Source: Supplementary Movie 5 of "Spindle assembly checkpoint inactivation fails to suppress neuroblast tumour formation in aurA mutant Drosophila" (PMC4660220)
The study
The authors remove the spindle assembly checkpoint (SAC), which holds cells in mitosis until chromosomes are correctly attached, from Drosophila mutants with faulty spindles, and examine the division of larval brain stem cells (neuroblasts). Earlier work found slow mitosis in aurA mutants and presumed that the SAC was responsible.

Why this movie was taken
It belongs to a set comparing wild-type, aurA and aurA mad2 neuroblasts. This one is a double mutant, lacking functional Aurora A kinase (null allele aurA 8839) and the SAC protein Mad2. Left panel: cyclin B-GFP, which reports the amount of cyclin B; middle: RFP-histone H2A, which marks chromosomes; right: merge, GFP green and RFP red. Panel order is inferred from the frames. Dissected third-instar larval brain, spinning-disk microscope, maximum-intensity projections, one Z series every 30 s. The clock (h:min:s) runs from -00:10:00 to 00:39:00; zero is nuclear envelope breakdown. Scale bar: 5 µm in the matching figure, not stated for the movie.

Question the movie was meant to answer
How do cyclin B level and chromosome arrangement change over time in a neuroblast lacking both Aurora A and Mad2?

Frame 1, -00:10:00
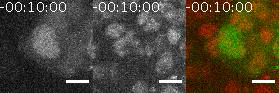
The subject is a larval neuroblast, a large stem cell that normally divides asymmetrically to renew itself and bud off a small daughter. Cyclin B activates Cdk1 to drive mitotic entry. Unattached kinetochores then use Mad2 to restrain APC/C-Cdc20, protecting cyclin B until the chromosomes are attached; its destruction then permits mitotic exit. Aurora A promotes centrosome maturation and spindle assembly. This cell lacks both proteins, so it must build a spindle without Aurora A and has no SAC to delay exit if attachment is poor. If the SAC alone causes the slow mitosis of aurA mutants, cyclin B should now fall promptly after nuclear envelope breakdown; a persistent delay would point to another cause.

Ten minutes before breakdown, the cell has already accumulated cyclin B, concentrated in a rounded domain well above the fainter signal around it. This domain may be a nucleus importing cyclin B, as happens in prophase in other cells, but without a membrane marker it could also be the cell body. H2A in and beside it is weak and patchy, with no resolved condensed chromosomes or metaphase plate, consistent with late G2 or early prophase. Several neighbouring nuclei have clear H2A but little cyclin B, so they are probably not near mitosis.

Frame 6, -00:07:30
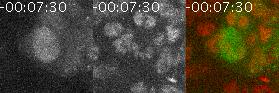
The neuroblast holds its cyclin B and remains before nuclear envelope breakdown. Across these two and a half minutes the cyclin B-GFP signal neither falls nor clearly spreads, so the cell shows no sign of net cyclin B destruction. That is expected at this stage, when APC/C activity toward cyclin B is normally low; Mad2's absence from the checkpoint has not yet been tested.

The enriched domain settles from a slanted, uneven outline into a smoother oval, with a fainter halo around it. If the bar is 5 µm, the domain is roughly 6 by 7 µm, smaller than a typical neuroblast, which favours a nucleus loaded with cyclin B surrounded by cytoplasm, although the cell edge is not marked. H2A remains patchy along its margin, without resolved condensed chromosomes; some of that signal may come from overlapping neighbours in the projection. A nearby chromatin mass now resolves into two rounded nuclei, probably through movement or focus rather than division.

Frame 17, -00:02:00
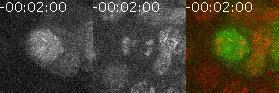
The neuroblast is in prophase, condensing its chromosomes while it holds its cyclin B, two minutes before nuclear envelope breakdown. From about -6:30 small compact H2A pieces become resolvable inside the cyclin B-rich domain, near one margin, where only coarse patches could be seen before, so condensation is already under way more than six minutes before breakdown. By -2:00 compact clumps lie just inside opposite margins of the domain, as when condensing chromosomes sit against the nuclear envelope. They are unlikely to be separated anaphase sets, because cyclin B is still high and the envelope has yet to break down.

How fast the chromosomes condensed cannot be measured: between -2:30 and -2:00 most neighbouring nuclei are replaced in a single step, pointing to a change of focus. The same step restores a full round domain after cyclin B had developed a dim centre and then a notch, and makes cyclin B look brighter, so none of these is evidence of loss or a late surge. Some of the H2A along the domain's margin belonged to overlying neighbours, which disappear with the refocus. With no sustained cyclin B loss, the cell has not begun mitotic exit, and the missing checkpoint remains untested.

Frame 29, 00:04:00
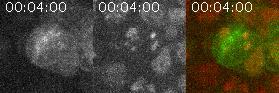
The neuroblast has entered prometaphase and is probably starting to build a spindle. Around time zero the cyclin B-rich domain loses its sharp edge, and by +1:00 cyclin B fills a wider cell body. That supports reading the domain as a nucleus that released its contents when the envelope broke down. The lower local signal therefore mostly reflects dilution, not clear destruction.

Cyclin B already forms a short bright streak by +0:30, strengthens there through +3:00, and by +4:00 extends as a curved band between the chromatin clumps. Cyclin B-Cdk1 is known to bind spindle microtubules and centrosomes, so this is probably the forming spindle, although no tubulin marker confirms it. In a wild-type neuroblast of the same set, cyclin B also marks two lasting spots where the spindle poles form; here no such pair is visible. That fits weak centrosomes, since *aurA* neuroblasts recruit little of the centrosome protein Cnn (PMC9009772).

The chromosomes resolve into several compact clumps that stay scattered around this band and form no plate. Despite that disorder and the missing checkpoint, cyclin B persists at four minutes, which is still too early to call exit delayed.

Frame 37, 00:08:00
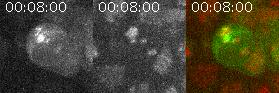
The neuroblast remains in prometaphase, gathering most of its chromosomes to one side instead of aligning them. The cyclin B band shortens and brightens, and by +7:30 its brightest part is a compact focus that partly overlaps the largest H2A clump, with a fainter arc still following the cell edge. The focus probably marks cyclin B on the chromosomes, or on spindle microtubules next to them, and need not be a pole: in a wild-type neuroblast of the same set the brightest cyclin B also gathers at the chromosomes, apart from two small pole spots. A lopsided spindle with poorly separated poles is possible without Aurora A, but nothing here marks the poles.

The smaller chromosome group stays together until about +6:30, then splits. One piece lies near the main clump, while another moves away toward the far side, with a faint cyclin B spot beside it, perhaps on its kinetochores. Unequal pieces and persistent cyclin B argue against anaphase.

Cyclin B's local brightening looks like redistribution, since neither its total in the cell nor the cytoplasm clearly falls. In wild-type neuroblasts cyclin B starts to fall 4 to 7 minutes after envelope breakdown and anaphase follows at about 9 to 10 (PMC4058087). At eight minutes, persistence without Mad2 begins to hint at a SAC-independent delay.

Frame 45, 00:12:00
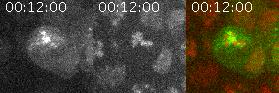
The neuroblast is still in prometaphase, now drawing its outlying chromosomes back to the main group. The piece that had moved toward the far side turns back by +8:30 and joins the main clump as a chain by +10:00. That chain shortens until, at +12:00, the chromatin forms one bent mass with two arms. Spindle microtubules have probably captured the stray chromosomes and are pulling or sliding them inward.

Cyclin B stays concentrated where the arms meet, with H2A overlapping and partly wrapped around it. The focus keeps within about a micrometre of the chromatin's centre as the mass changes shape, which suits a pool on the chromosomes or on the microtubules among them. Whether the spindle around it has one pole or two cannot yet be told. There is still no plate or chromosome separation.

Cyclin B shows no sustained loss. A wild-type neuroblast of the same set has already separated its chromosomes by +11:00, so persistence at twelve minutes in a cell without Mad2 strengthens the case for a SAC-independent delay.

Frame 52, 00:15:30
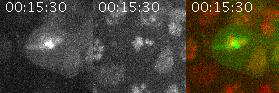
The neuroblast is still in prometaphase, and its spindle seems to be lengthening into a more linear, probably bipolar structure. By +14:00 cyclin B forms a tapering band whose narrow end reaches toward the cell edge beyond the larger chromatin clump, while a shorter arm runs past the smaller one. If this cyclin B marks microtubules, the spindle now has an axis with an arm on each side of the chromosomes. The brightest focus lies among the chromatin clumps, close to their common centre, where a wild-type neuroblast also gathers cyclin B, so it is more likely a chromosome-associated pool than a central pole. The unequal arms suggest a lopsided or tilted spindle.

The chromosomes draw together briefly at +12:30, then resolve by +13:00 into two unequal groups that stay close and do not form a plate. Their gap does not steadily widen, and cyclin B remains strong, so this is poor congression, not anaphase.

The focus sharpens without clear dimming of the cytoplasm, suggesting redistribution. At +15:30, cyclin B's persistence without Mad2 further supports a SAC-independent delay, perhaps in APC/C-driven destruction.

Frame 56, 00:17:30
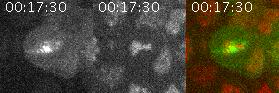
The neuroblast is still in prometaphase, gathering its two chromosome groups into one but not yet aligning them all. The smaller group links to the larger by about +16:30 and then forms a stalk, while the larger group spreads crosswise, so that by +17:30 the chromatin resembles a T. The crossbar lies across the cyclin B band and the stalk runs roughly along it. If the band marks the spindle, some chromosomes may be starting a plate while others trail along the microtubules, still uncongressed. A tilted, disordered mass could look similar in projection, and the single snapshot at +17:30 does not establish a plate. The joining of the groups supports the earlier reading that their separation was not anaphase.

Cyclin B keeps its bright focus near the junction and its tapering arm toward the cell edge. The focus looks a little grainier at the end, but neither it nor the cytoplasm shows sustained loss. Even without Mad2, this cell has not visibly begun mitotic exit at 17.5 minutes, extending the apparent SAC-independent delay.

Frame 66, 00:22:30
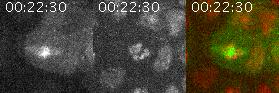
The neuroblast is still in prometaphase, and its chromosomes have rearranged into a ring around the middle of a probably bipolar spindle. The stalk of the T is drawn in by +18:30, the chromatin bends into an arch by +19:00, and from about +20:00 it forms a lumpy ring that opens and closes slightly. The possible plate at +17:30 therefore did not persist.

Cyclin B's bright focus sits inside or just beside the ring's centre, with arms on both sides of the chromatin: a long one reaching the nearby cell edge and a shorter one opposite. Between about +20:30 and +22:30 the long arm weakens while the short one strengthens, which looks like the spindle tilting or becoming more even, not like destruction. Two arms favour a bipolar spindle seen at an angle, with the chromosomes ringed around it. With no pole marker, a monopolar array with the chromosomes held around it is not fully excluded.

The focus remains bright, and neither the cell's total cyclin B nor its cytoplasm shows sustained loss. With no anaphase at 22.5 minutes despite Mad2's absence, something other than the SAC is probably delaying exit.

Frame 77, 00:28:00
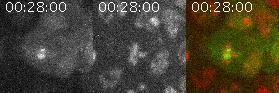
The neuroblast has begun destroying cyclin B, first from its spindle, while its chromosomes draw into a more plate-like arrangement. From about +25:00 the cell's total cyclin B starts to fall, and by +28:00 both spindle arms have faded and the focus has shrunk to two small adjoining spots. The diffuse cytoplasm is still almost unchanged, so the spindle pool is being lost rather than simply released. Neighbouring cells do not fall in step, which makes a focus change or bleaching less likely. A wild-type neuroblast of the same set also loses its spindle signal before its chromosome focus. In *Drosophila* embryos the poles clear first too, whereas in S2 cells the centrosome pool lasts longest (PMC6706241).

The chromatin ring closes into a lumpy mass by +26:00, and from about +27:00 forms a bar crossing the former cyclin B axis, with a side arm still out of line. The ring may therefore have been a tilted, uneven plate on a bipolar spindle. The remaining cyclin B overlaps the bar, perhaps on kinetochores or nearby microtubules. No chromosome sets have separated, so the cell is not yet in anaphase. Starting this late without Mad2, cyclin B loss supports a SAC-independent delay.

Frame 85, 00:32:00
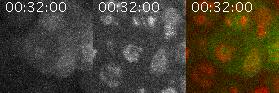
The neuroblast has now destroyed most of its spindle- and chromosome-associated cyclin B and is probably already starting anaphase. The remaining focus, still over the chromatin, weakens through +30:30, is barely visible at +31:30 and nearly lost by +32:00. The surrounding cytoplasm now dims as well, from about +29:00, but much of its cyclin B remains. Cyclin B in neighbouring cells persists, arguing against bleaching or a general focus change. APC/C-driven degradation is the likely cause; the falling Cdk1 activity should permit exit.

The chromosomes draw in their side arm and form their most compact bar, the best plate so far, from +29:00 to +30:00. From +31:00 the bar shortens and widens step by step along the spindle axis, reaching about one and a half times its earlier width by +32:00 as a rounded, ring-like mass. This is probably the first parting of sister chromosomes: a wild-type neuroblast of the same set passes through a similar rounded mass with a faint cyclin B remnant just before its sets resolve. A plate turning toward us could look alike, and two sets are not yet distinct.

Cyclin B destruction therefore remains possible but is completed at the chromosomes only about half an hour after envelope breakdown. Without Mad2, that timing strongly favours a SAC-independent delay, perhaps because Aurora A normally helps cyclin B degradation proceed on time.

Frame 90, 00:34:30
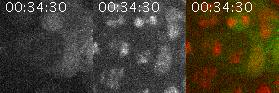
The neuroblast is in anaphase and is pulling its chromosomes apart, having begun about 31 to 32 minutes after envelope breakdown. The rounded chromatin mass opens at +32:30, resolves into two sets by +33:00, and their spacing grows in every frame, from about 3 to 4.6 µm by +34:30 if the bar is 5 µm. This sustained separation, unlike the earlier transient splits, implies that cohesin has been cleaved and that a bipolar spindle is pulling. It shows that the rounding up to +32:00 was the start of anaphase or led straight into it.

The local cyclin B focus is gone, but destruction is not finished: a little over half of the diffuse cytoplasmic signal remains when the sets part and about a third at +34:30, while neighbouring cells keep theirs. Cyclin B is also still being degraded during anaphase in *Drosophila* S2 cells (PMC6706241). APC/C probably degraded both cyclin B and securin, the latter freeing separase.

One set looks larger and brighter, which could reflect depth or unequal segregation. No obvious chromatin bridge remains, though fine lagging material could be missed. Without Mad2, anaphase this late cannot be blamed on the SAC, so the delay needs another cause.

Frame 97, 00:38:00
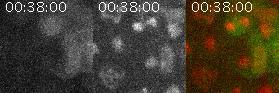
The neuroblast completes most of its chromosome separation and is probably passing from late anaphase into telophase. The two H2A sets move apart at nearly 2 µm per minute until about +36:00, then slow, and their spacing is nearly steady at about 8 µm from +37:00, almost twice the +34:30 distance (taking the bar as 5 µm). This sustained movement supports a working bipolar spindle. Pulling toward the poles and spindle elongation probably both contribute, but without a tubulin marker their shares cannot be separated.

The set that was larger and brighter from the start remains so, though it looks softer by +38:00, perhaps beginning to decondense. The other set becomes larger and more distinct from about +37:00, as it nears a neighbouring nucleus whose signal may add to it. The difference between them narrows, so depth may explain part of it, but unequal segregation is not excluded. No chromatin bridge is evident.

Cyclin B does not return around either set, and the cytoplasm dims further, close to background by about +37:00, while neighbouring cells retain theirs. Continued APC/C activity probably keeps Cdk1 low, permitting exit. Cytokinesis and daughter size remain unresolved because the membrane is unmarked.

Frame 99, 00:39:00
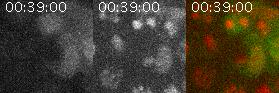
The neuroblast holds its separated chromosome sets apart and is probably moving through telophase. Their spacing stays nearly constant through +39:00, so poleward movement and spindle elongation are essentially complete. The set that was brighter throughout dims a little further but remains the brighter and larger one, while the other, beside a neighbouring nucleus, becomes fainter and drawn out. Decondensation could explain this, but so could drift out of focus, since neighbouring nuclei also shift slightly at the end. Cyclin B stays near background between and around the sets, as expected if APC/C remains active and Cdk1 stays off. Cytokinesis cannot be judged.

Over the whole movie, this cell kept its cyclin B for about 25 minutes after envelope breakdown and lost its spindle and chromosome pools by about +32:00. Its chromosomes became plate-like by about +29:00 and began to part at about +31:00 to +32:00, while diffuse cyclin B was still falling; that pool neared background by about +37:00. Without Mad2, the SAC cannot account for that wait. Aurora A probably helps timely cyclin B destruction by another route, and its absence may incidentally give the chromosomes time to align. One cell cannot establish the mechanism.

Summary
A dividing neuroblast uses cyclin B-Cdk1 to enter and hold mitosis. APC/C then destroys cyclin B, and normally securin, to allow anaphase and exit. Mad2 would restrain APC/C while kinetochores are unattached, and Aurora A would help mature centrosomes and build the spindle; this cell lacks both. Ten minutes before envelope breakdown, cyclin B already filled a domain that was probably the nucleus, where condensing chromosomes could be resolved from about -6:30. By +1:00 cyclin B had spread through the cell while concentrating on a probable spindle, without the two pole spots seen in a wild-type cell. From about +14:00 it formed an uneven, two-armed band with its brightest focus among the chromosomes. These stayed disordered: scattered at +4:00, in two groups at +15:30, T-shaped at +17:30 and ring-like by about +20:00 to +22:30. Cyclin B's total held to about +25:00, then the spindle arms faded, and the chromosome focus was nearly gone by +32:00. The chromatin formed a bar from about +27:00, most compact at +29:00 to +30:00, widened from +31:00 and resolved into two sets by +33:00, which reached nearly steady spacing by +37:00. Bipolar separation shows that the spindle, though slow to organise, eventually worked.

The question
The movie answers the question clearly for the timing of cyclin B and only partly for chromosome arrangement. Cyclin B persists for about 25 minutes after envelope breakdown. Its spindle and chromosome pools are then lost by about +32:00, while the diffuse pool falls from about +29:00 to near background by +37:00, so destruction continues through anaphase. Chromosomes align late, after disordered, changing arrangements, and begin to part at about +31:00 to +32:00. A wild-type neuroblast of the same set has separated its chromosomes by +11:00. Projection and a missing spindle marker leave the quality of the plate uncertain. Without Mad2, the SAC cannot readily explain the wait, which supports a role for Aurora A in timely cyclin B destruction. Later work also reports that removing the SAC does not restore normal timing in *aurA* neuroblasts, and that active Polo shortens their mitosis (PMC9009772). One cell alone cannot show this.

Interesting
First, cyclin B loss is slow as well as late. It begins about six minutes before the chromosomes part, against about three in wild-type neuroblasts (PMC4058087), and starts slightly before the chromatin becomes bar-like. Destruction may therefore not wait for a finished plate, although the earlier ring could already have been a tilted one. My confidence is low. Depolymerising microtubules in many *aurA mad2* cells would test it: unchanged loss timing would argue against a link to alignment.

Second, both cyclin B arms fade before the focus over the chromatin, and a wild-type cell of the same set shows a similar order. Spindle cyclin B may be degraded first and a kinetochore or nearby microtubule pool last, as known in part from embryos, though S2 cells keep their centrosome pool longest (PMC6706241). I am fairly sure of the order, less of the locations. Tubulin and kinetochore markers, with photobleaching to measure exchange, would separate degradation from redistribution.

Third, the two chromosome sets look different from the moment they part, one larger and brighter, the other fainter and finally drawn out. Daughters might have inherited unequal chromosomes or decondense at different rates, but focus or depth could explain it. My confidence is low. Full Z-stacks, a membrane marker and chromosome-specific FISH would distinguish these.

